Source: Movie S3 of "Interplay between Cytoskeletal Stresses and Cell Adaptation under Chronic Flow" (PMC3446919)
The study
The authors culture MDCK cells (canine kidney epithelial line) in a fibronectin-coated microfluidic chamber, expose them to steady fluid shear stress for hours, and use a FRET sensor inserted in α-actinin to follow stress in that protein and the arrangement of the actin cytoskeleton.

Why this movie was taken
It is the static, no-flow control for the movies taken under shear. The cell transiently expresses actinin-sstFRET. Only the CFP (donor, Cerulean) channel is shown, in greyscale, as a single panel; it shows where the tagged actinin is, and the authors use it as a label for F-actin. Brightness here is not a readout of stress, which needs the acceptor/donor ratio. Live widefield imaging, 63× oil objective, 37°C and 5% CO2. The caption gives one image every 3 min for 3 hours; the file has 51 frames, which at that interval is about 2.5 hours. No clock or scale bar is known for this movie.

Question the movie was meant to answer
Without flow, what do the actinin/F-actin distribution, the cell's shape and its position do over a few hours?

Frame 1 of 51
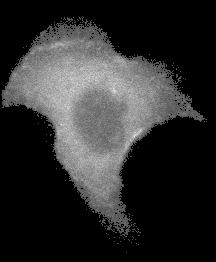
This MDCK cell holds its shape by balancing actin-driven protrusion and adhesion to fibronectin against the pull of its own actomyosin. α-Actinin is an antiparallel dimer that crosslinks actin filaments into bundles and networks and helps tie them to adhesions, so tagged actinin marks where F-actin is organised, on top of an unbound pool. With no flow, this control asks how much the cell remodels and moves by itself.

At the start the cell is well spread and asymmetric, with a broad fan on one side of the nucleus, a pointed lateral corner and a tapering process opposite. That resembles a front and a tail, but one frame cannot show migration. Most actinin is diffuse through the cytoplasm and brightest around the nucleus, where the cell is probably thickest; the nucleus largely excludes it. Few thick stress fibres are resolved. Actinin is concentrated in an arc behind the fan's margin, probably a transverse actin bundle, and along the concave edge beside the nucleus, where a contractile cable probably spans two anchored regions. The speckled margins are thin cytoplasm near the display cutoff, so the true edge may lie further out. Untransfected neighbours would be invisible, so the cell may not be alone.

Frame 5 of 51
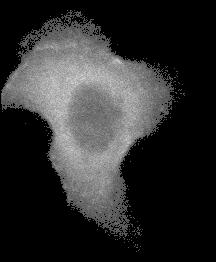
Without flow, the cell is already redistributing its anchorage and actin within about 12 minutes. The pointed lateral corner withdraws, more than half of it in the first 3 minutes, and becomes a blunt lobe, which then bulges on its underside and fills in. Such a fast recoil suggests that adhesions at the tip let go under actomyosin tension, followed by new local protrusion.

Actinin along the concave edge beside the nucleus dims as the corner withdraws and is barely distinct by now. The bundle probably lost an anchor and, with it, tension; in other cells, bundles relieved of myosin tension are taken apart [PMC4714978]. Bleaching alone cannot explain the dimming, because actinin has meanwhile concentrated at the notch between fan and lobe, perhaps where a new contractile edge is forming.

The largest gain of ground is along the tapering process, which spreads on its flank facing away from the lobe and more than replaces the area lost at the corner. The fan's thin margin also extends modestly while the actinin arc behind it becomes patchier. The nucleus has begun to shift away from the lobe, by about a tenth of its length. A process that widens instead of retracting weakens my front-and-tail reading: the cell is exchanging ground between sides.

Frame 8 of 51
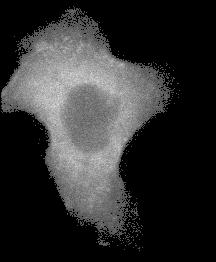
Without flow, the cell keeps turning over its actin structures within minutes while it goes on shifting ground from the lobe to the process. Between about 12 and 21 minutes, the actinin arc behind the fan's margin shortens to one bright stretch and then breaks into diffuse patches, as actinin-rich cytoplasm fills more of the fan. Probably the transverse bundle is disassembling and its actinin is rejoining the looser network, although a bundle leaving focus could also fade.

The underside of the lateral lobe pulls back into a smooth concave edge running toward the tapering process, and actinin lines that edge more distinctly again. This fits a contractile edge re-forming between remaining anchors. The notch spot I suggested as its start fades within 3 minutes, so it was transient.

The process continues to widen, mostly on the flank facing away from the lobe, with only a thin, unsteady margin added on the lobe-facing side. The nucleus keeps shifting away from the lobe at the same pace as before, perhaps because local pulling is unbalanced, but the fan is not advancing in step, so this is not yet directed migration.

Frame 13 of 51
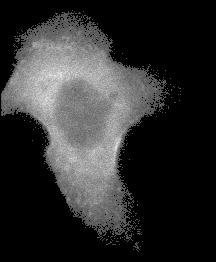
The cell is rebuilding a contractile edge between the lateral lobe and the tapering process. From about 21 to 36 minutes, actinin along this concave border condenses into a sharp, bright cable while the border moves inward. Local brightening against a fairly steady cytoplasm favours real recruitment, probably α-actinin crosslinking filaments that myosin pulls taut between anchors. That supports the re-formation I suggested earlier.

The lobe dims and narrows, its underside withdrawing, so it is probably thinning as cytoplasm drains back toward the cell body. The nucleus continues to shift modestly away from it, toward the fan. A small actinin-poor spot beside the nucleus becomes distinct late on and may be a vesicle.

Behind the fan's margin, a patchy actinin band lines up again by about 30 minutes and persists in part, so the arc's earlier loss was not lasting disassembly; it probably turns over or moves through focus. The fan keeps a broad, thin margin ahead of it, yet the outline shows little net travel.

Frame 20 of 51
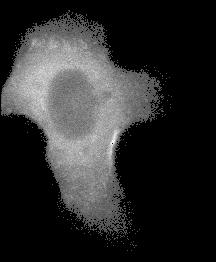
The cell is strengthening its contractile edge between the lateral lobe and the process, though not steadily. Between about 36 and 57 minutes, actinin there first becomes patchy, then from about 51 minutes condenses into the brightest cable so far, as the border creeps further inward. Because the nearby cytoplasm does not brighten, α-actinin is probably being recruited as the bundle is remodelled under myosin pull; brightness alone cannot show that tension rose. The dark point inside the cable is probably a saturated pixel, not a break.

The nucleus keeps moving away from this edge toward the fan, and its angular lobe-facing side smooths into an oval. Unbalanced actomyosin pulling or cytoplasmic flow could do this. The actinin-poor spot persists as the nucleus moves away from it, so it is a separate body, consistent with a vesicle.

The process dims, probably by thinning, and the lobe becomes blunter. Actinin foci persist behind the fan's margin, which does not advance: the cell is still reorganising internally more than travelling.

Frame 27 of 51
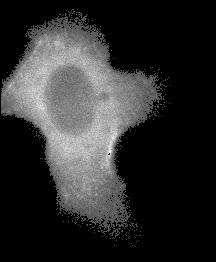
The cell maintains its contractile edge while it remodels it. Between about 57 and 78 minutes, the actinin cable between lobe and process persists, but its brightest stretch jumps back and forth along its length, toward the process by about 66 minutes, back toward the lobe from about 69, and toward the process again at 78. Crosslinking is probably being redistributed within a bundle that stays anchored at both ends. The border has nearly stopped moving inward, and the process pushes out a small shoulder just beyond the cable, tightening the concave arc. Local protrusion is probably resuming where the cable's restraint ends.

The flank of the fan opposite the lobe draws in from convex to nearly straight, with a faint line of actinin near its far end. A second edge may be coming under tension between anchors, though this line is much weaker than the main cable. Foci behind the fan's margin keep rearranging without the margin advancing.

The nucleus, with the presumed vesicle still beside it, now drifts toward the fan at about half its earlier pace. It slows as the cable's border stops moving in, so the two may share a cause, such as the lobe side no longer contracting. With no flow, the cell reshapes locally around a fairly stable footprint.

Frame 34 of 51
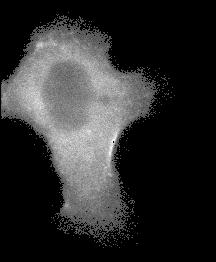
The cell is turning its process into a neck, mainly by drawing in the flank opposite the cable. Between about 78 and 99 minutes, that flank turns concave while the cable-side flank hardly moves, and the middle of the process narrows by roughly a tenth. An actinin focus sharpens where the moving flank meets the process's spread end. This fits an adhesion-linked actin anchor with a second contractile edge pulled between it and the cell body. Thin cytoplasm later spreads sideways just beyond the focus, while the opposite corner of the end withdraws, so the process swaps footholds rather than simply retracting. Faint actinin strands cross it briefly, perhaps short-lived bundles.

The shoulder beyond the main cable smooths away within minutes, so the protrusion I suggested there did not last. The cable itself dims until about 93 to 96 minutes, then brightens sharply at 99 with its brightest stretch nearer the lobe, so its crosslinking fluctuates while the edge it lines stays put. The faint line along the fan's flank also fades, weakening my idea of a tensed edge there.

Actinin behind the fan's margin gathers into a brighter, uneven arc near one corner, without the margin advancing. The nucleus moves further toward the fan, still slowly, leaving the presumed vesicle behind.

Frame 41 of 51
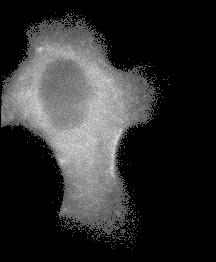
The cell holds its contractile edge while spreading the actinin along it more evenly. Between about 99 and 120 minutes, the cable stands out most near the start, then its peak softens relative to nearby cytoplasm while the band remains continuous along the arc. Crosslinking is probably being redistributed; brightness cannot show whether tension fell. The border has stopped creeping inward and eases slightly outward, and its curve deepens because the lobe's underside and the process bulge slightly at either end, as expected if the cable restrains only the edge between them. The opposite flank draws in slightly more, so the neck keeps its width.

Behind the fan's margin, actinin lines up into a more continuous arc close to the nucleus. The fan withdraws its lobe-side shoulder and extends its far corner, so it reorients more than it advances. Opposite the lobe, where the cell leaves the field, its border on the process side advances while its border on the fan side mostly falls back. This region therefore slides toward the process without lasting widening, though its full footprint is unseen.

The focus on the process fades, yet its corner stays pointed, probably still anchored. The presumed vesicle disappears by about 108 minutes, through shrinkage, fusion or movement out of focus.

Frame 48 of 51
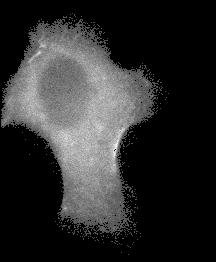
The cell briefly lines a second flank with a resolved actin structure. Between about 138 and 141 minutes, a short, sharp line of actinin appears just inside the edge opposite the lobe, ending beside the foci at the fan's corner. The arc behind the fan had first become patchy and gathered into those foci, so α-actinin is possibly crosslinking filaments into a bundle anchored there, perhaps bearing contractile load. It is seen only once. Only part of the nuclear border softens at the same time while the cell's edges stay sharp, so a whole-cell focus shift is unlikely, but a membrane fold could still contribute.

That flank had already straightened as the cell's contact with the field edge narrowed from the fan side to a pointed corner, mostly by about 123 minutes, while the border on the process side kept its new ground. This fits tension between anchors preceding the visible line.

The main cable persists while its border eases slightly further outward; its peak sharpens and shifts away from the process end, while the process's bulge flattens. A corner focus reappears on the process, consistent with continued anchorage. The nucleus still creeps toward the fan and now lies close behind the arc. The footprint stays largely in place.

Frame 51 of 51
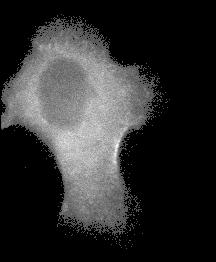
The cell keeps its main contractile edge while its weaker actin structures come and go. The actinin line on the flank opposite the lobe is gone within 3 minutes, so my reading of a second load-bearing bundle is weakened: it was a very short-lived bundle, or a fold or structure briefly in focus. Foci behind the fan's margin also regroup from frame to frame, with one appearing near the nucleus at about 147 minutes and fading by 150.

The main cable stays sharp through about 147 minutes, then dims slightly, with its border holding the slightly outward position it had reached. Its persistence alongside such rapid turnover suggests stable anchors, with actinin probably exchanging within the bundle. Near the field edge, the margin above the pointed corner draws in slightly by about 144 minutes; by 150 the margin beyond it spreads out again, leaving a small notch. Local retraction and protrusion are alternating beside a corner that is probably still adherent.

Over about 2.5 hours without flow, this cell shifted its nucleus toward the fan by about four fifths of the nuclear length. It also traded its lateral corner for ground along the process and the flank opposite the lobe, keeping about 84% of its starting visible footprint. Its actinin/F-actin pattern was therefore dynamic, not frozen, even without shear.

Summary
This MDCK cell holds its shape by setting adhesion to fibronectin and local protrusion against the pull of its actomyosin; α-actinin crosslinks the filaments. Starting as a broad fan with a pointed lateral corner and a tapering process, it withdrew the corner within minutes, probably because adhesions let go, while the process spread on the flank facing away from it. Actinin along the nearby concave edge was barely distinct at about 12 min. By 21 min, actinin lined a smoother edge there, and by 36 min it had condensed into a cable. The cable persisted to 150 min with fluctuating brightness. Its border moved inward until about 60 min, held, then eased slightly outward after about 90 min. This fits a contractile bundle between stable anchors; actin cables also form at concave edges of MDCK colonies [PMC10482382].

From about 78 to 99 min the flank of the process opposite the cable became concave, making a neck with a spread end. Actinin behind the fan's margin repeatedly broke up and regrouped, without sustained advance of the margin. The nucleus moved half its length in the first 57 min, then crept on toward the fan at about half that speed or less.

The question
Largely answered for this one cell. Without flow, actinin was mostly diffuse, with one long-lived edge cable (frames 13–51) and short-lived arcs and foci elsewhere (frames 1, 8, 41, 48). Shape changed substantially: the corner became a lobe (frames 1–8) and the process became a neck (frames 27–41). Position changed modestly: the cell kept about 84% of its starting visible footprint, lost the rest mainly at the lateral corner, and gained an equal area along the process and opposite flank. The centre of the visible outline moved only about a quarter of a nuclear length. So the static baseline is a cell that remodels largely in place. In the paper's flow movie, by contrast, actinin builds a bright band along much of the periphery, though in different cells.

The paper's static FRET movie has outlines matching this cell. Its average signal drifts down by less than 3% of its colour range, with no step as the cable forms, so average actinin stress probably changed little. Opposite rims differ steadily there, as imperfect channel alignment would produce, so the cable's own stress remains unread. Other limits are one cell, about 2.5 hours, no scale bar, thin margins near the display cutoff and part of the cell outside the field; actinin only approximates F-actin.

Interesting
1. The nucleus moved about four fifths of its length relative to the ground, while the outline's centre shifted far less and partly in another direction. It slowed near 60 min, when the cable's border stopped moving in and while it was still well short of the actinin arc, so braking by the arc is unlikely. That timing hints that contraction on the lobe side pushed or pulled it; microtubule motors or cytoplasmic flow are alternatives. Disrupting LINC complexes, or inhibiting myosin or dynein, while tracking the nucleus would separate these.

2. The concave cable outlasted the other actinin structures, though its brightest stretch jumped along it within minutes. Its persistence is clear; stable end adhesions with exchanging actinin are probable. Paxillin imaging would show the anchors, FRAP would measure exchange, and laser cutting would reveal tension through recoil.

3. The neck formed as the flank opposite the cable became concave, with an actinin focus where it met the process's spread end (frames 27–41), while the cable flank stayed put. A second contractile edge between anchored corners could do this, but no lasting cable was resolved there, so passive retraction between adhesions is a strong alternative. Local myosin inhibition should relax the neck if contraction maintains it, and micropatterned adhesions would test whether anchor spacing sets its curvature.

